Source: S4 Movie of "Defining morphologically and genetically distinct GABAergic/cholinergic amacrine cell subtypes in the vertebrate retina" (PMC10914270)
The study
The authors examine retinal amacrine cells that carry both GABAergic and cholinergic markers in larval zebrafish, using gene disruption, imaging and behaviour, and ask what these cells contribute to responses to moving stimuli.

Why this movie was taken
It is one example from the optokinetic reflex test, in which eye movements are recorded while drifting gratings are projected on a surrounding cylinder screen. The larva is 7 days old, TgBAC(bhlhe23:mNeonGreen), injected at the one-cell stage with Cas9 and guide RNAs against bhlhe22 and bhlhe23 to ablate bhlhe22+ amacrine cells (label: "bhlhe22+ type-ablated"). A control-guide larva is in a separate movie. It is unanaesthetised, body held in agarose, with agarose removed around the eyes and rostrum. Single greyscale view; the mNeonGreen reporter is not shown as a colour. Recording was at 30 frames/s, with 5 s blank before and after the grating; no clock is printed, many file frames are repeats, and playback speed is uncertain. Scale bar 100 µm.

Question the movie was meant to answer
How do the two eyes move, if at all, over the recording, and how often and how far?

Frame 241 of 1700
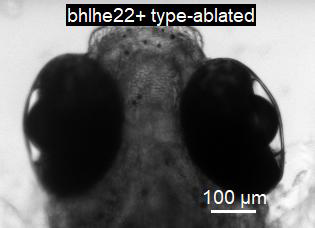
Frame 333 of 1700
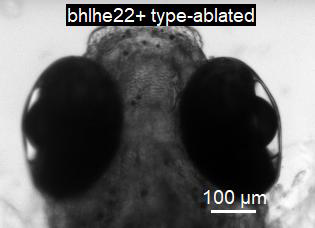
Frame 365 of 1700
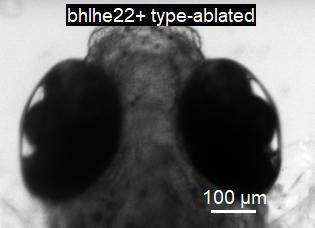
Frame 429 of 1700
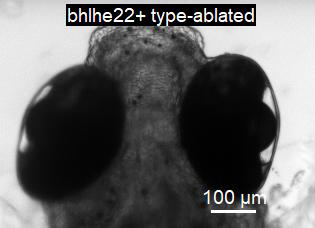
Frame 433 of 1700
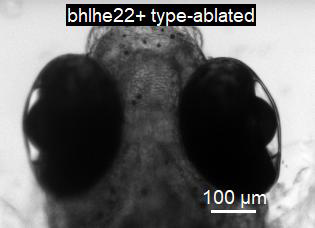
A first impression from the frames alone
Intervals between fast resets roughly double each time while slow-phase speed does not fall to match. The noted resets near frames 241, 255, 282, 333 and 433 are about 14, 27, 51 and 100 file frames apart. The slow phases grow (about 5, 8, then 15 degrees in the exposed-lens eye), but their speed stays near 0.3-0.5 degrees per file frame until about 403. The motion drive therefore seems to hold up while the reset comes later and later. Optokinetic resets normally come at a variable but broadly stable rate. My inference is that burst triggering fades or its eye-position threshold rises, so the later stalls could begin as a failure to reset rather than a failure to see motion. The jerk near 360 lies inside the last interval and may hide a saccade, and five events can look regular by chance.

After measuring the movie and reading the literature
Eye resets cluster early; doubling is not secure
In one larval zebrafish lacking one amacrine cell type, the eyes flicked back at unusually short intervals when stripes began moving and at more ordinary intervals later, but the tidy doubling depends on ignoring a body jerk that also returned one eye, so it is not good evidence of a failing reset circuit.

The key test, a second bhlhe22-ablated larva, cannot be run: there is one movie. Tail movement and burst-neuron activity are not recorded either.

A larva watching moving stripes follows them slowly, then flicks its eyes back. The first reader saw these resets come ever later while following speed held, and suspected a failing reset trigger. I tracked both eyes and checked with a second angle measure, which agrees in timing but reads 1.3-1.4 times larger. All five named resets are real, with intervals of 15, 27, 51 and 99 frames, in the first of four stimulus directions, near real time.

Regular doubling depends on ignoring the jerk at 358-361. Across it the right eye moved back 7 to 12 degrees while the head was left turned by about one degree; the left eye was not returned. The right eye's last interval is therefore about 27 plus 70 frames. The left eye's remains 99.

Preserved speed is true of one eye in two. Over the first three phases the left eye slows about 3.5-fold by both measures, matching the longer intervals. The right eye does not slow steadily and is fastest after the jerk, before stalling.

In three other larvae, 0 of 3 show doubling and 9 of 9 first-direction intervals are 66-84 frames; the control-guide fish rises slightly, 72 to 84. The unusual part of the ablated fish is its early short intervals, rather than its last one. They overlap with vertical head shaking, and larval saccades can accompany swims. But strong shaking began after the first two resets, resumed later without any, and a jerk in the sox2-ablated fish brought no cluster. Restlessness as the cause is thus inferred and untested.

A failing trigger fits the late stall and the missing resets in direction two. Against it, the reset at 433 is the largest of the series, and resets 24 frames apart return in direction three.

The paper reports fewer saccades of unchanged size, and its review file says eyes stay pegged for a while, 'as the control group'. Fig 5 and S6 Fig plot no eye traces or intervals. The nearest work I opened shows speed and reset frequency declining over minutes in wild-type larvae.

Judgement: events confirmed; doubling not robust; trigger failure not supported. This concerns one fish and says nothing general about ablated larvae. Intervals, eye positions and speeds across the paper's 21 ablated and 19 control-guide larvae, with tail movements scored, would settle it.

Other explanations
1. Fading burst triggering or rising position threshold (the reader's), about 15%. FOR: pre-reset right-eye position goes -0.9, 2.0, -0.9, -7.4, -14.8 deg, and the right eye hangs near -14.8 at 405-427 with no reset; then none for 87 frames and none in direction 2. AGAINST: the 433 reset is the largest (+21.6/+14.8); the right eye returned in the jerk from only -1.7; resets 24 frames apart reappear in direction 3. Triggering itself is unmeasured.

2. Falling visual drive, so the eye reaches its reset point later, about 20%. FOR: left-eye speed falls as intervals grow in the first three phases (travel 6.6, 9.7, 7.9 deg; second measure 9.1, 12.5, 10.8). AGAINST: the right eye is fastest (0.53-0.73) in the last interval, and left speed does not keep falling.

3. Ordinary optokinetic adaptation, about 7%. FOR: speed and quick-phase frequency decline in wild-type larvae, fast component about 0.4 min. AGAINST: the change here takes under 7 s; S5 rises only 72 to 84, S6 and S7 show no steady rise.

4. Tracking or frame-repeat artefact, under 3% for the five resets: two measures and head registration agree.

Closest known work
Nearest opened: PMC6910917 (passages read). In wild-type larvae, slow-phase velocity and quick-phase frequency both decay during 20 min of one-way stimulation; in negative afternystagmus and stimulation records the two measures correlate. Same: resets become rarer. Different: minutes, not seconds; no ablation. Left as new: only the order of four intervals in one fish, which is not secure.
PMC10914270 (source, passages read): same fish; fewer saccades at unchanged amplitude; no interval series.
PMC7618497 (passages read): conjugate saccades serve as optokinetic fast phases and also accompany swims and turns.
PMC8260785 (passages read): ramp-to-threshold timing of spontaneous saccades in the dark; lesions delay saccades.
PMC8209155 (one irrelevant passage returned).
Waddington and Harris 2013, human quick-phase intervals: seen only as a reference, not found by search, not opened.

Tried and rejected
Stimulus timing from background brightness: flat; eye-region brightness gave the steps. First two S7 tracking runs saved nothing; the lighter run had right-eye plateaus and a false event at 400, checked by the second measure. First head-motion script failed, rerun. Whether the jerk only rotated the head: rejected for the right eye, head rotation about 0.9 deg. Whether 313 is a reset: undecided. Shaking as a sufficient cause: rejected (436-520). Chance of doubling: post hoc, not decisive.

